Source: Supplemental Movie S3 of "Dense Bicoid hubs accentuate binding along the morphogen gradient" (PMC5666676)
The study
The authors use lattice light-sheet microscopy to film single molecules of the transcription factor Bicoid (BCD), which forms an anterior-to-posterior gradient, in nuclei of living early Drosophila melanogaster embryos, and ask how it moves and binds DNA along the gradient.

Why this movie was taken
100-msec exposures blur out moving molecules, so the authors also recorded with short exposures for tracking molecules from frame to frame. The line is yw; his2av-mrfp1; bcdE1, egfp-bcd, in which all BCD carries eGFP. Grey signal should be BCD-eGFP, excited at 488 nm in a sheet about 400 nm thick. Exposure was 10 msec, one frame per 15 msec; the last printed clock reads 14970 ms, and about half the file's 1000 frames are distinct. There are four unlabelled panels, possibly different positions or nuclei; this is not stated. No scale bar is visible; camera sampling was 100 nm per pixel, but the movie may be resized. The first frame looks different (mostly white), perhaps a file artefact.

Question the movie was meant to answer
Can individual BCD-eGFP molecules be detected and followed at this short exposure, and how do they move?

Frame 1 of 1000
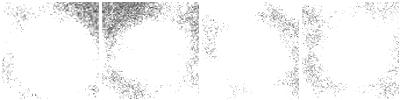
Bicoid (BCD) is a homeodomain transcription factor translated from maternal mRNA anchored at the anterior of the Drosophila embryo. As it spreads and is degraded, it forms a gradient falling toward the posterior. In the early syncytium, nuclei share one cytoplasm, and BCD enters each interphase nucleus, concentrates there, and binds sites in enhancers of targets such as hunchback. Other imaging work describes most BCD as diffusing or binding only briefly, so a nucleus probably holds a changing mixture of free and DNA-bound molecules. All BCD here carries eGFP, and 10-msec exposures should catch both slowly moving and bound molecules; the fastest may still blur.

At the start, each panel has a broad, rounded, saturated region bordered by weaker, grainy signal. The simplest reading is that each panel frames one interphase nucleus packed with BCD-eGFP, with less in the surrounding cytoplasm. The high signal would fit fluorophores not yet bleached, so molecules overlap too densely to separate. The frame could instead be a display-scaling artefact, and if the contrast were inverted the nuclear reading would fail. No individual molecule can be identified yet, and one frame cannot show movement; sparser signal in later frames would support the unbleached-nucleus reading.

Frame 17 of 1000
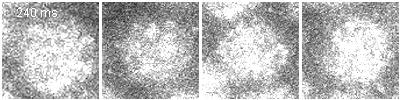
BCD-eGFP is being switched off optically faster than biology could remove it. Within 240 ms, signal falls progressively in every nucleus and in the surrounding cytoplasm, while the nuclei stay in place as rounded, BCD-rich compartments. Other work puts BCD turnover at tens of minutes and nuclear-cytoplasmic exchange at around a minute, so photobleaching of the illuminated eGFP, perhaps with some molecules entering dark states, is the likely cause; the BCD itself should remain. Unbleached molecules diffusing in from above and below the sheet probably replace only some of those lost.

The steady decline supports the unbleached-nucleus reading and makes a one-frame artefact or inverted contrast unlikely. BCD-rich areas at the edges of the third panel are probably neighbouring nuclei sharing the cytoplasm. The second panel's nucleus comes out of saturation first, perhaps because it held less BCD, though its gradient position is unknown. The nuclear grain changes between frames and still cannot be assigned to single molecules.

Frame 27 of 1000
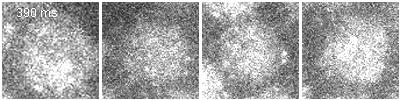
The nuclei still hold more BCD-eGFP than the cytoplasm, but photobleaching is thinning the fluorescent pool towards a density where single molecules might stand out. All four nuclei lose about a tenth of their displayed signal over these 150 ms without moving or visibly shrinking, so this remains loss of fluorophores rather than BCD export. The cytoplasm dims alongside them. The second nucleus is the dimmest, yet it stands out from its own cytoplasm at least as strongly as the others, at nearly 1.8 times, so its surroundings are dim too. A lower BCD level across that region of the embryo, or weaker illumination there, would explain this. The fourth keeps the densest signal.

Compact spots begin to emerge, including two in and beside the second nucleus at 360 ms and one or two at the edge of the third at 390 ms. They are candidates for single molecules or small groups, though none can be followed convincingly across neighbouring times. Brief visits would fit diffusion: at a few µm²/s, typical of free transcription factors, BCD could cross the 400-nm sheet within tens of milliseconds. Blinking, bleaching or noise could look the same, so binding cannot yet be judged.

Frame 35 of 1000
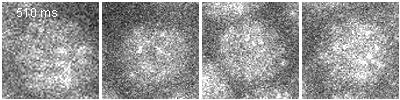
The nuclei keep BCD-eGFP concentrated while individual patches inside them reshuffle about as fast as the displayed clock, which steps by 30 ms, can follow. All four nuclei lose about a tenth of their signal over these 120 ms, and their excess over the cytoplasm falls in step, so bleaching still outpaces any resupply of fluorescent BCD from outside the sheet.

The first nucleus shows the one lasting unevenness: its lower part is brightest at 390 and 420 ms and stays some 10 to 15% above the nuclear average to 510 ms, so BCD is somewhat more abundant there even as the finer grain changes. Small groups in the second appear in different places almost every time. The pair of spots at the third nucleus's edge is no longer distinct by 420 ms, so it gives no evidence of lasting binding. At a few µm²/s, a free molecule would move roughly half a micrometre in 30 ms, enough to break up small patches. Other work describes local BCD hubs (PMC6307861), but chance crowding and photon noise could explain these patches equally well.

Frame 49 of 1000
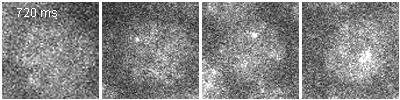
Bleaching has thinned the BCD-eGFP pool enough for the first plausible slow or bound molecule to stand out. All four nuclei lose about 14% of their signal over 210 ms. The first loses most of its excess over cytoplasm, but at 720 ms it still shines about 1.6 times brighter than its surroundings, like the others.

In the upper part of the third nucleus, BCD-eGFP forms a compact spot at 570 ms and keeps the same site, within about two camera pixels, in every 30-ms image to 720 ms, while a neighbouring spot at 690 ms is gone 30 ms later. A freely diffusing molecule would move several times farther within one such step, so the spot fits BCD held on DNA for at least 150 ms. Successive visitors to the site, or several molecules there, could look the same. The second nucleus's spot is clear only at 720 ms and says nothing about binding.

The fourth nucleus gathers a broader BCD-rich patch in one region from 690 ms, about a quarter above the nuclear average at 720 ms. It is too wide for one clear molecule; several bound molecules, a local hub or chance crowding remain possible.

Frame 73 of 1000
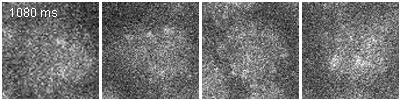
The nuclei still hold about 1.6 times as much BCD-eGFP signal as the cytoplasm, and small groups of molecules flicker above a dimming, mobile pool. All four nuclei lose about 15% over 360 ms, a slower rate than before, so the most easily bleached molecules have gone and resupply from outside the sheet may offset part of the loss.

In the third nucleus, BCD-eGFP marks the same upper site at 750 and 780 ms and is lost by 810 to 840 ms. Present since 570 ms, it makes a strong case for binding lasting roughly 200 ms; the end could be unbinding, bleaching or movement out of the sheet, and successive visitors remain possible. At the left edge of the second nucleus, a spot at 930 ms is weaker at 960 ms and a faint one returns there at 1050 ms, so a revisit or a blinking bound molecule is possible.

The fourth nucleus's broad patch persists at 750 ms and disperses by 780 ms. Separate small groups appear at 870 and 900 ms, and two patches at 1080 ms, one near the old site but not clearly on it. This weakens a stable hub and favours transient crowding or short-lived clustering.

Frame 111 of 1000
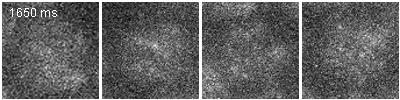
The nuclei now hold a sparse enough pool of fluorescent BCD for individual molecules to stand out, while most visits remain too brief to link. All four nuclei lose a further 16 to 21% over 570 ms, the fourth most, so bleaching continues but more slowly, as expected if resupply offsets part of it.

The fourth nucleus gives the best new candidate for binding: near its periphery, BCD-eGFP marks one site at 1470, 1500 and 1530 ms, shines brightest at 1560 ms, is missed at 1590 ms and returns at the same place at 1620 and 1650 ms. Free diffusion would have carried a molecule away within one 30-ms step, so BCD held on DNA for about 180 ms is plausible, with the gap and the weakening reflecting blinking or axial movement; a second visitor could look the same. Another spot, near the centre at 1260 ms, is gone by 1380 ms.

The first nucleus's patch at 1170 ms lies in its lower part, which stays enriched through much of the interval. The third's right-hand side is bright at 1170 ms and again around 1530 to 1650 ms, and its upper part is beginning to dim relative to the rest. BCD therefore seems unevenly distributed within nuclei, not only fleetingly crowded.

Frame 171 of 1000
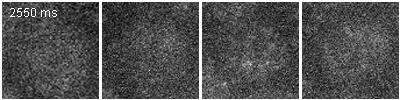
BCD's fluorescent pool is becoming uneven inside the nuclei as bleaching thins it. All four dim by a fifth to a quarter over these 900 ms and remain about 1.4 to 1.5 times brighter than cytoplasm. Averaged over the interval, the third nucleus's upper part holds only about three-quarters of the lower part's excess, although half a second into the movie the two were nearly equal, and the fourth's upper right is now richer than the rest. BCD-rich territories where bleached molecules are replaced faster, uneven illumination, or a slight change in the depth sampled could explain this.

Three visits last longer than free diffusion should allow. In the fourth nucleus, BCD-eGFP marks one site in the rich upper right in most 30-ms samples from 1950 to 2130 ms, and a spot returns close by at 2400 ms. In the third, a bright spot stays put from 2130 to 2190 ms and is gone by 2220 ms. In the second, a spot near its lower margin holds from 2040 to 2100 ms. Brief DNA binding is plausible for each, and the fourth's return fits a favoured chromatin region, though blinking or greater local abundance would also produce it. The other visits are single samples.

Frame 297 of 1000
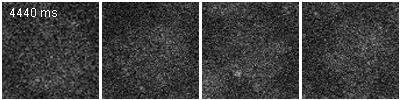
The nuclei now contain so few fluorescent BCD-eGFP molecules that short encounters stand out, and the second nucleus gives a convincing held one. Near its centre, BCD-eGFP marks one site at 3240 and 3270 ms, again from 3330 to 3390 ms and at 3450 ms, missing only two samples between. Free BCD would have left within one 30-ms step, so a molecule bound for about 200 ms that blinks, or rapid rebinding at one site, is plausible. The fourth nucleus also holds a weaker spot in its upper right from 2940 to 3030 ms. All nuclei dim by about a quarter over 1.9 s, more slowly than at first.

Most visits are much shorter. The third nucleus's bright spot at 4140 ms is absent 30 ms before and after, and the one at 4440 ms is equally brief, so they are separate visits rather than one slow track. Spots below the second nucleus mostly fall near or within a neighbouring nucleus at its lower border, so they give no clear evidence of cytoplasmic binding.

The unevenness deepens: the third nucleus's upper part keeps about 0.6 of the lower part's excess, and the fourth's upper right is about a third richer than its average. Individual spots scatter, but this regional pattern is stable.

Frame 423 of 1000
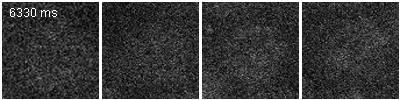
BCD-eGFP now appears as isolated brief visitors over a thin nuclear pool, with one clear exception in the third nucleus. There, a spot in the lower part holds one site from 5670 to 5790 ms, fading towards the end, so BCD bound for about 120 ms is plausible, while its close companion at 5700 ms is a single-sample visit. The held spot lies in the BCD-rich lower part, where arrivals are simply more likely.

In the second nucleus, BCD-eGFP forms a compact spot toward its lower left at 5400 ms, another further in at 5700 ms and a third above and to the right at 6000 ms. Each is gone within 30 to 60 ms and none bridges the gaps, so they are separate visits rather than one track. In the third nucleus, the spots at 4740 and 5070 ms appear elsewhere and are equally scattered.

Dimming is about 15% over 1.9 s, consistent with partial resupply, and all four nuclei remain about 1.3 to 1.4 times brighter than cytoplasm. The third nucleus's upper part stays poor in fluorescent BCD and the fourth's upper right stays rich, so the uneven distribution outlasts individual visits many times over.

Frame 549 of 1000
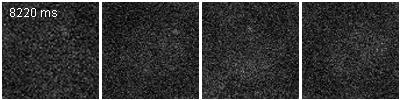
The first nucleus now gives the longest BCD dwell so far. Near its centre, BCD-eGFP forms a spot at 6840 ms, then marks the same site in almost every 30-ms sample from 6930 to 7320 ms. Free BCD would leave within one sample, so a bound molecule that blinks, or repeated rebinding at one site for roughly half a second, is plausible. The spot is weak and its brightness varies, so successive molecules could also contribute.

The third nucleus's lower part shows a different behaviour. Its spots at 6990, 7260 and 7590 ms lie at nearly matching positions, with only weak signal from 7170 to 7230 ms joining them to anything, and a brighter one at 7320 ms lies clearly to one side. Several molecules visiting a BCD-rich region explain this better than one held molecule. The spot at 8220 ms lies elsewhere again, so it is not a return.

Elsewhere visits stay brief: the second nucleus's lower-left spot at 6660 ms is gone by 6960 ms, though another holds a site from 7320 to 7440 ms. Signal falls about 12% over 1.9 s, with all four nuclei still faintly enriched, so partial resupply remains plausible.

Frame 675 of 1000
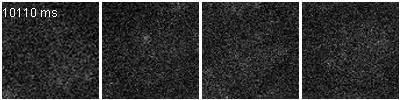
BCD keeps sampling the nuclei in short visits, while one site in a neighbouring nucleus holds it for about half a second. At the lower-left border of the third panel, a compact BCD-eGFP spot stays at one position in most 30-ms samples from 8820 to 9360 ms; that site is dark before and after. A bound molecule that blinks, or a short-lived cluster where molecules rebind, would fit. That neighbour lies partly outside the view, so its surroundings cannot be judged.

In the third nucleus itself, BCD-eGFP forms a diffuse patch in the lower part at 8850 ms, spread more thinly at 9180 ms, and a sharper spot to one side that holds from 9720 to 9780 ms and is gone by 9810 ms. These shifting positions argue against one stably bound molecule. The lower part holds about twice the upper part's BCD excess throughout, so local abundance is enough to explain the repeated visits there, with or without favoured rebinding.

Other visits are brief: the first nucleus's lower spot at 8520 ms, the fourth's right-hand spot at 9180 ms and the second's compact spot at 10110 ms, which lasts a single sample. Enrichment is down to about 1.3 times the cytoplasm, with only slight further dimming, as expected of a small pool.

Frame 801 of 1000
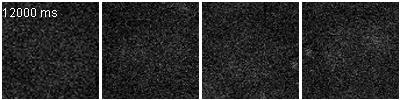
The fourth nucleus now gives the clearest single-molecule binding event in the movie so far. In its upper right, BCD-eGFP switches on at 11520 ms, dims at 11550 ms, then holds its position without measurable drift in every 30-ms sample to 11700 ms and disappears by 11730 ms. Its brightness stays nearly constant apart from the one gap and falls away within one sample, as expected of one fluorophore that bleaches, or of one molecule that unbinds and leaves. Free BCD could not stay put for 180 ms, so binding, with one blink, is the best reading. The site borders the nucleus's BCD-rich upper right, which supports a favoured region, though local abundance would also draw visits there.

Most other visits are short. In the second nucleus, spots appear at the right side at 10740 ms, lower at 11040 ms and lower still at 11370 ms. Each lasts one or two samples with nothing between, so they are separate visitors rather than a path. Their brightness matches the fourth nucleus's held spot, so they are probably single molecules too.

Overall dimming is slight, and all four nuclei, including the first, stay about 1.3 to 1.4 times brighter than cytoplasm.

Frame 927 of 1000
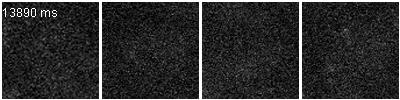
BCD molecules that still fluoresce keep arriving in these largely bleached nuclei, and several are held for 90 ms or more. In the second nucleus, BCD-eGFP holds a site near the upper edge from 13080 to 13170 ms, brightening until it vanishes. A second site, right of and below the centre, is marked from 13650 to 13740 ms and again to 13860 ms, with one dark sample between, and is lost by 13890 ms. The third nucleus holds a spot in its upper part from 13110 to 13200 ms. Free BCD would leave each place within one 30-ms step, so brief DNA binding is plausible, with blinking or a second visitor filling the gap.

Other visits are single samples. The bright, compact spot above and left of the second nucleus's centre at 12960 ms is absent 30 ms before and after; the molecule barely moved during its 10-msec exposure, but no longer binding is shown.

Near the third nucleus's lower-left border, the weak patch at 12630 ms falls in the neighbouring nucleus. The fourth's upper right stays about 1.4 times richer than its nuclear average, although its spot at 13890 ms lies elsewhere. Average signal falls only about 5%, consistent with a small residual pool.

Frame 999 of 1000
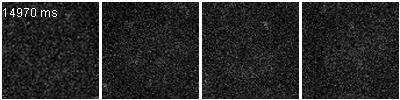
The last second again shows some BCD lingering while most visits stay brief. In the second nucleus, left of centre, BCD-eGFP returns to nearly the same place from 14430 to 14790 ms, strongest at 14430 and 14550 ms, with dark samples between, and none is clear there afterwards. Free BCD would have left within 30 ms, so a bound, blinking molecule or repeated binding at one site over about 360 ms is plausible. In the third nucleus, an upper-right spot appears at 14730 ms and is still there at 14970 ms, moving little, so it is held for at least 240 ms and its end is not recorded. The fourth nucleus holds a spot left of centre from 14100 to 14220 ms, with one gap.

Elsewhere, turnover is fast: the third nucleus's two bright spots at 14070 ms and the fourth's right-hand patch at 14250 ms are each gone by the next time shown. Average signal barely changes. The third nucleus's upper part and the fourth's upper right keep their low and high BCD levels to the end. Short exposures therefore detect sparse, probably single BCD molecules, many crossing within one 30-ms step and some held for a tenth to a third of a second.

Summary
Maternal BCD enters the nuclei of the early embryo, concentrates there and searches DNA for target enhancers. At the start, each panel shows one nucleus packed with fluorescent BCD-eGFP. Nuclei and cytoplasm then dim together, with a fast phase of roughly a second and a slower one of about five. This is far faster than known BCD turnover (half-life about 26 min, PMC6121778), so photobleaching is the likely cause. The slower phase is consistent with partial resupply from outside the sheet. All four nuclei stay enriched over cytoplasm, about 1.7 times at 240 ms and 1.2 to 1.4 times at 15 s, and neither move nor visibly shrink.

As the pool thins, compact spots stand out. Most strong ones are gone within 30 ms, fitting mobile BCD or rapid bleaching. Others hold one site, including the third nucleus from 570 to 780 ms, the first from 6840 to 7320 ms and the fourth from 11520 to 11700 ms. Meanwhile the fluorescent BCD becomes uneven within nuclei and stays so.

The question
Yes for detection, partly for following. The fourth nucleus's spot at 11520–11700 ms keeps its position and nearly constant brightness, apart from one gap, and disappears within one sample, as one molecule would; isolated spots elsewhere are about as bright. About a quarter of strong spots after 1.5 s are seen again at the same site 30 ms later, against a few percent by chance, and runs of five or more linked detections are several times commoner than when the images are shuffled. So some BCD is held for about 100 to 500 ms, probably on DNA, while many molecules leave within one step. Bleaching and blinking also end or interrupt spots, so these are not residence times. Only every second 15-msec time is shown, and free BCD moves most of a micrometre in 30 ms, so the file suits following held molecules better than mobile ones. It gives no bound fraction; other tracking found about half of BCD immobile, with specific binding near 2 s (PMC6307861).

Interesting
First, BCD becomes regionally uneven. The third nucleus's upper part matches its lower part at about half a second, but keeps less than half of the lower part's excess by the end, while the fourth becomes richest at its upper right and lower left. The patterns of the fifth to tenth seconds and of the last five closely match. BCD-rich chromatin territories, uneven bleaching and resupply, or a slight change in sampled depth could explain this. Confidence in the pattern is high, in a chromatin cause low. Film the histone marker alongside, and repeat with freely diffusing nuclear eGFP.

Second, some sites hold BCD for about half a second, as in the first nucleus and in a neighbour of the third at 8820–9360 ms. One blinking molecule or rapid rebinding in a hub could do this. Confidence in retention is moderate, in a hub low. Film BCD lacking DNA binding, and a histone as a stably bound standard for bleaching and blinking.

Third, spots recur in the third nucleus's lower part at shifting positions. Spots are about as enriched there as the fluorescent BCD itself, so local abundance suffices. Confidence in favoured rebinding is low. Map spots against a labelled *hunchback* locus and a null scaled to local BCD.

